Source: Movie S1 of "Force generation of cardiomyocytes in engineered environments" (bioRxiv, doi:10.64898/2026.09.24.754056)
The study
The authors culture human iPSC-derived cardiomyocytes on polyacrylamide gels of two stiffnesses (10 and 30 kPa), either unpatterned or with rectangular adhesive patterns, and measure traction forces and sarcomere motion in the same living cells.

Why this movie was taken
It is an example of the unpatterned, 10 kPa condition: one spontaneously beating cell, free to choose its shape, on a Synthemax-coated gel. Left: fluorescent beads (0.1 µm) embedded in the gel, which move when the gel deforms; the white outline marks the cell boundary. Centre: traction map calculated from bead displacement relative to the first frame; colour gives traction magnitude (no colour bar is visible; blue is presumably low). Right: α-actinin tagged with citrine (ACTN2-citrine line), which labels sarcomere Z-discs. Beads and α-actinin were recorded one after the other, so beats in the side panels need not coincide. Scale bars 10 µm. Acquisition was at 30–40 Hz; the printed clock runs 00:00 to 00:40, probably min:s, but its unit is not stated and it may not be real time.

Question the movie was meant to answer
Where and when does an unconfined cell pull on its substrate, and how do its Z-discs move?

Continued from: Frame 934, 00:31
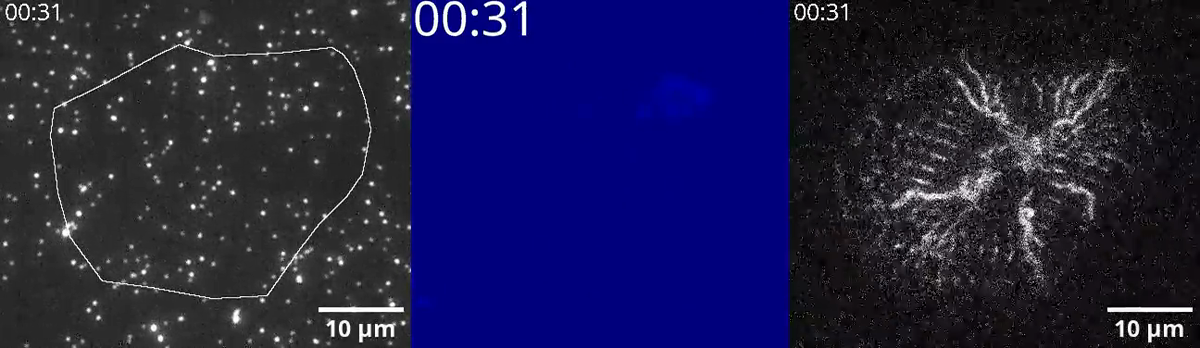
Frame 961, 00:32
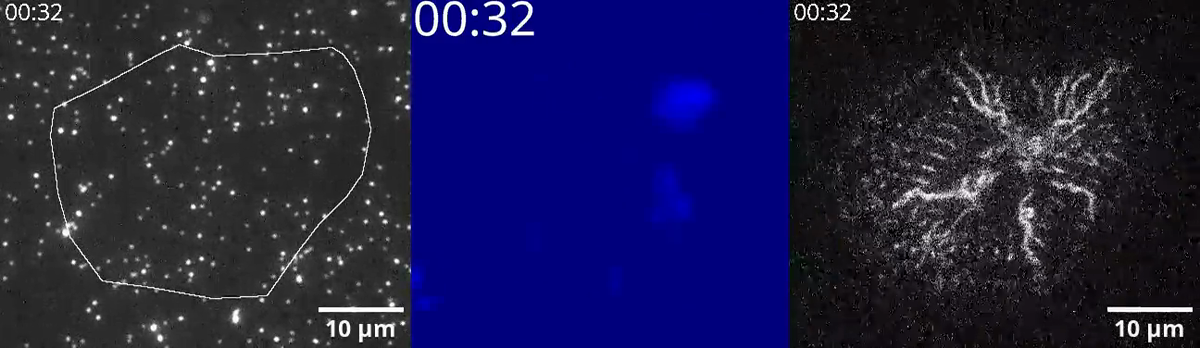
The cell starts its seventh beat only at the end of this interval, pulling hard inside the upper-right corner and more weakly at the site below it. The pause is nearly seven clock units from the sixth onset, clearly longer than the earlier four to five; one long gap could be ordinary variation in spontaneous pacemaking.

Just before the beat, the corner's resting traction fades and goes blank, then clear traction appears there within about 0.15 s, if the clock is in seconds. A beat adding to ordinary resting tension should not pass through zero. The beads move inward steadily through the blank moment, from slightly outside their first-frame position to inside it. This supports a partly contracted reference frame, crossed once as crossbridges build force and again as they release it.

The lower left shows no clear rise yet, repeating the regional order. The separately recorded ACTN2-citrine arms are at rest and show no clear shift.

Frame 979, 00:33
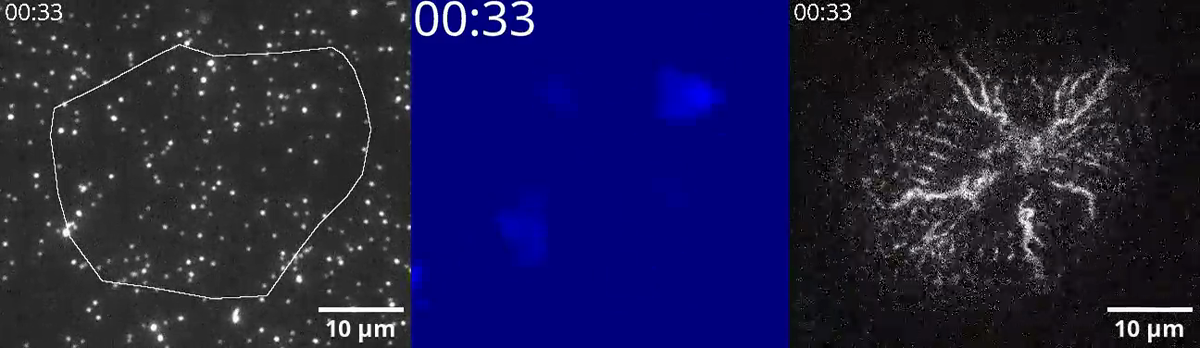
The cell completes its seventh beat, loading the same five sites, again hardest inside the upper-right corner and next at the lower left. The corner beads move inward at a fairly even rate for about 0.4 s and then return steeply, with traction collapsing within about 0.2 s, if the clock is in seconds. Calcium-driven crossbridge recruitment probably keeps loading the gel until calcium falls. Force still grows just before the peak, so this twitch lacks the brief plateau of some earlier ones. The beads are still displaced by nearly half their peak at 00:33, so relaxation is not complete.

The corner pulls about equally at 00:32 and 00:33, yet its partners differ: the site below it during the rise, the lower left and faintly the upper left during the fall. This makes a constant reference offset an unlikely cause, but still cannot separate delayed activation from slower local relaxation.

In the separate ACTN2-citrine recording, the arms and striations are at rest and hold position.

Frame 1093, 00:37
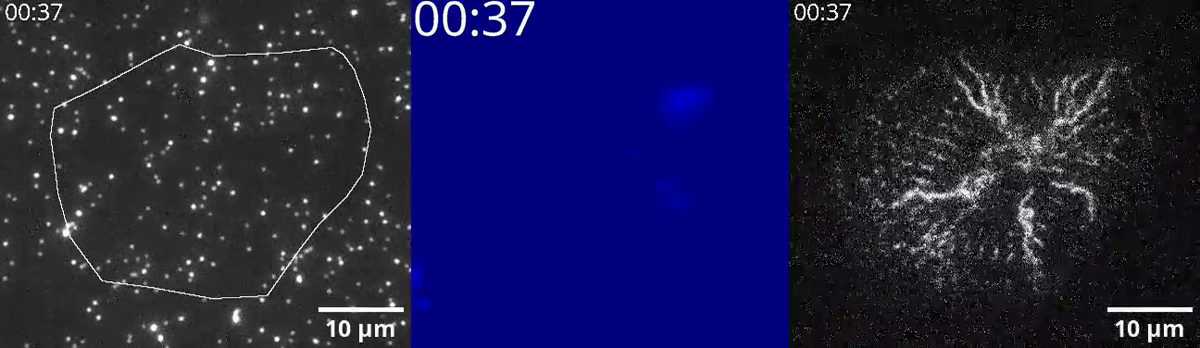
The cell finishes relaxing after its seventh beat, rests in the bead recording, and starts an eighth by 00:37, about four to five clock units after the last onset. The long pause before the seventh beat was therefore ordinary variation in spontaneous pacemaking, not progressive slowing.

The separate ACTN2-citrine recording shows a full twitch in this interval. Z-discs move inward from late 00:33, reach about 0.4–0.9 µm at 00:34 and return to rest within about half a clock unit, with left-flank striations crowding and then spreading apart as circumferential sarcomeres shorten and relengthen.

Only the upper-right corner shows repeatable traction at rest, faint by 00:34 and then roughly level while its beads sit slightly outward of their first-frame position. It blanks just before the new beat. A signal outside the cell briefly rivals it at 00:36.

At 00:37 the corner pulls less than during the relaxation at 00:33, yet the site below it pulls more and the lower left is silent. Weaker overall force with a stronger partner cannot come from a detection threshold alone, so real regional timing gains support; its cause, delayed activation or slower local relaxation, remains open.

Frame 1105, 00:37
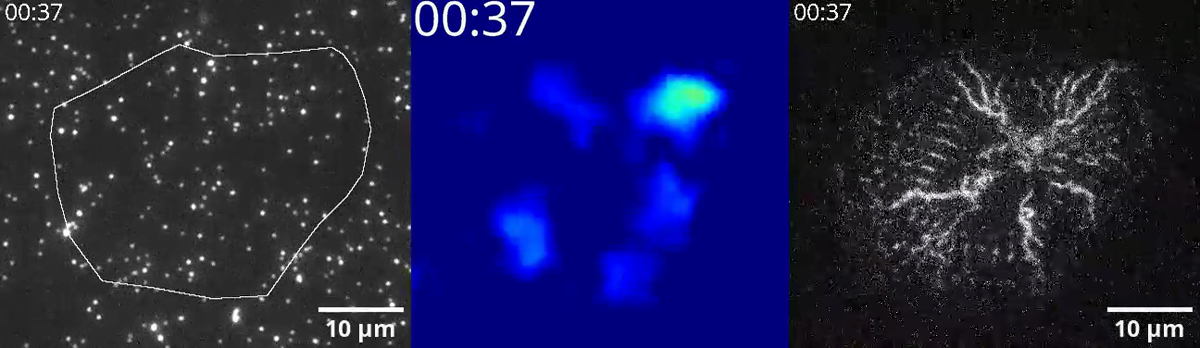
The cell builds its eighth beat, confirming the onset suspected in the last note: it loads the same five sites, hardest inside the upper-right corner. Force climbs for about 0.4 s, if the clock is in seconds, and the corner is still strengthening at the end, so the peak may not have been reached.

The regional order now resolves within the rise itself. The lower left appears less than 0.1 s after the site below the corner, draws level with it, then overtakes it before any relaxation. Slower local relaxation alone therefore cannot explain the difference. An action potential normally crosses one cell within milliseconds, so electrical delay is also unlikely. Local differences in calcium release, crossbridge recruitment or mechanical loading are more plausible, though calcium is not measured and a baseline offset could exaggerate the lag.

In the separate ACTN2-citrine recording, the arms hold position, with no Z-disc shortening distinguishable from noise.

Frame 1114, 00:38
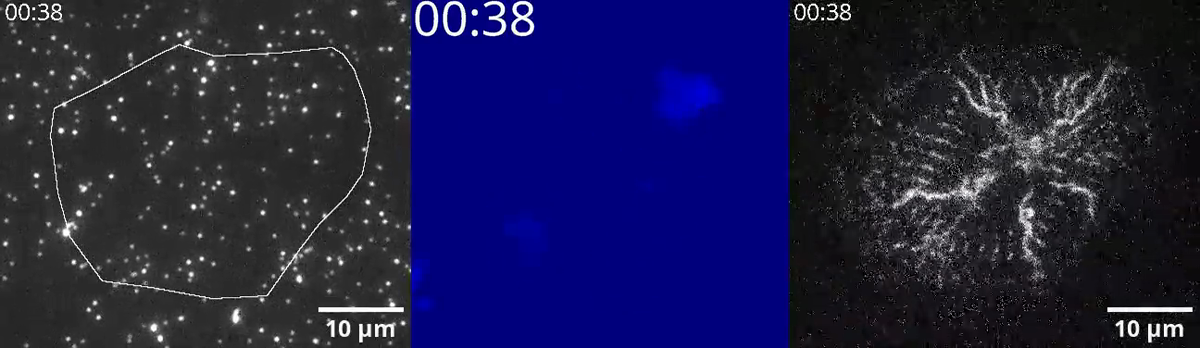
The cell passes the peak of its eighth beat and is well into relaxation. Traction was already near maximum at the end of the last interval, holds for only a frame or two, then falls at all five sites within about 0.2 s, if the clock is in seconds. The fall takes about half as long as the rise, probably because calcium removal lets crossbridges detach while the stretched gel recoils and pulls the sarcomeres back out. The map is nearly empty, but the corner beads still have about a third of their inward displacement, so the gel has not fully recoiled.

The lower left and the site below the upper-right corner are nearly matched early in the fall, but the lower left then stays slightly stronger. That fits its earlier late rise, though its last trace is no stronger than a signal outside the cell. The upper left clears along with the site below the corner, giving no support this time to a lag there.

The corner keeps faint traction at the end. The separately recorded ACTN2-citrine arms hold position, with no Z-disc shift distinguishable from noise.

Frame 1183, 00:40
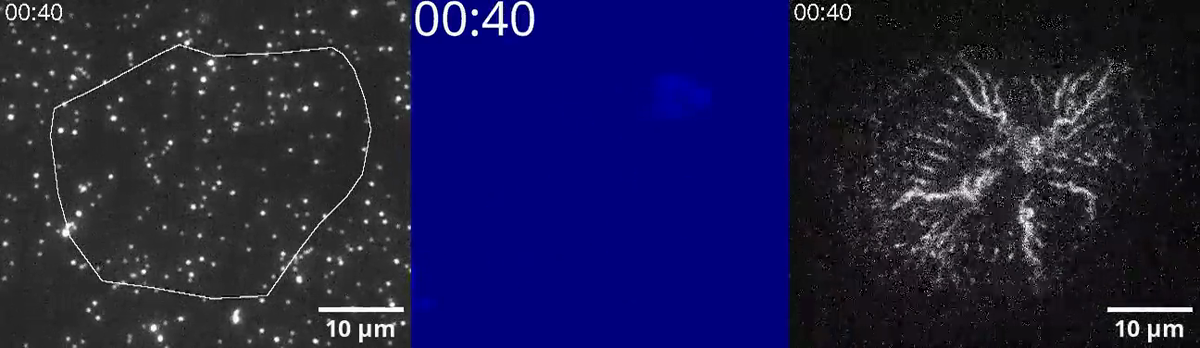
The cell finishes relaxing after its eighth traction beat and stays at rest in the bead recording until the movie ends. Most earlier onsets were four to five clock units apart, and the eighth was at about 00:37, so the lack of a ninth does not suggest that pacemaking has stopped.

The separate ACTN2-citrine recording shows one more twitch. Z-discs on every flank move inward from 00:38 by about 0.4–0.8 µm, reach their innermost position in the same clock unit and return before 00:39. They come back to the positions they left, so the Z-disc lattice is intact and its shortening is reversible. The left-flank striations draw together along the circumference, as expected of myofibrils running around the cell, and the arms are carried inward with them.

The lower left clears and stays quiet. The upper-right corner dims to the reference level, then regains faint traction within about half a clock unit and holds roughly level, while its beads return to their resting place. This again fits relaxation passing through a reference state that was still partly contracted. Signals still flicker outside the cell. Because the recordings are separate, Z-disc motion and traction cannot be matched within one beat.

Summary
This unpatterned cardiomyocyte beats spontaneously, with eight twitches in the bead recording and nine in the separate ACTN2-citrine recording. Traction onsets fall near 00:03, 00:09, 00:13, 00:17, 00:21, 00:26, 00:32 and 00:37, mostly four to five clock units apart, with one gap of nearly seven. Each beat loads about five patches, strongest inside the upper-right corner and usually next at the lower left. The beads move toward the cell centre, by about 0.45 µm at the corner and about half that at most other sites. Force builds over roughly 0.3–0.5 s and usually falls faster, if the clock is in seconds; the beads take slightly longer to recoil fully. Calcium removal, crossbridge detachment and gel recoil probably combine to end each twitch. The repeated pattern suggests that stable adhesions and myofibrils set where force appears.

Z-discs on every flank move inward by about 0.4–0.9 µm per twitch and return. They are innermost at about 00:01, 00:06, 00:10, 00:15, 00:21, 00:25, 00:29, 00:34 and 00:38. Averaged over the twitches, clear striations close from about 1.75 to 1.6 µm, a shortening of roughly 7–9%. Other iPSC-derived cardiomyocytes shorten by about 9–10% [PMC6485312], with spacings near 1.74 µm relaxed and 1.61 µm contracted [PMC12900557].

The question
The movie answers most of the question. The cell pulls inward at about five discrete sites, in brief twitches separated by longer rests. Z-discs converge on the centre, slowly in (about 0.6 s) and faster out (about 0.3–0.4 s), if the clock is in seconds. The radial striations draw together around the circumference, so many sarcomeres shorten along myofibrils that run around the cell. Multiaxial myofibrils are also usual in other cardiomyocytes without a long axis [PMC12900557].

Calibrated force cannot be read, and traction is relative to a partly contracted reference. Separate recording prevents matching Z-disc motion to force within a beat.

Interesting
1. The site below the corner repeatedly leads the lower left. Bead motion gives a half-rise lead of roughly 0.06 s on average, if the clock is in seconds. Local calcium release, crossbridge recruitment or mechanical loading may differ. I am moderately confident in the order and unsure of its cause. Fast calcium imaging with simultaneous traction vectors could test this.

2. The corner's faint resting traction is probably a reference effect. Its beads start about 0.06 µm inward of rest, and the map blanks when they cross that position on the way in and out of each beat. Confidence is high for the offset; true resting tension remains unknown. Reanalysis against a relaxed gel, after blebbistatin or cell removal, would reveal it.

3. The α-actinin arms move inward with each twitch, farther at their outer tips than near the centre, and traction patches lie roughly beneath their outer parts if the panels are aligned. The arms could be joined Z-discs where circumferential myofibrils meet, or radial bundles that bear force. Confidence in either is low. Co-staining actin, myomesin and vinculin would show fibre direction and adhesions; cutting one arm by laser during traction imaging would test load-bearing.

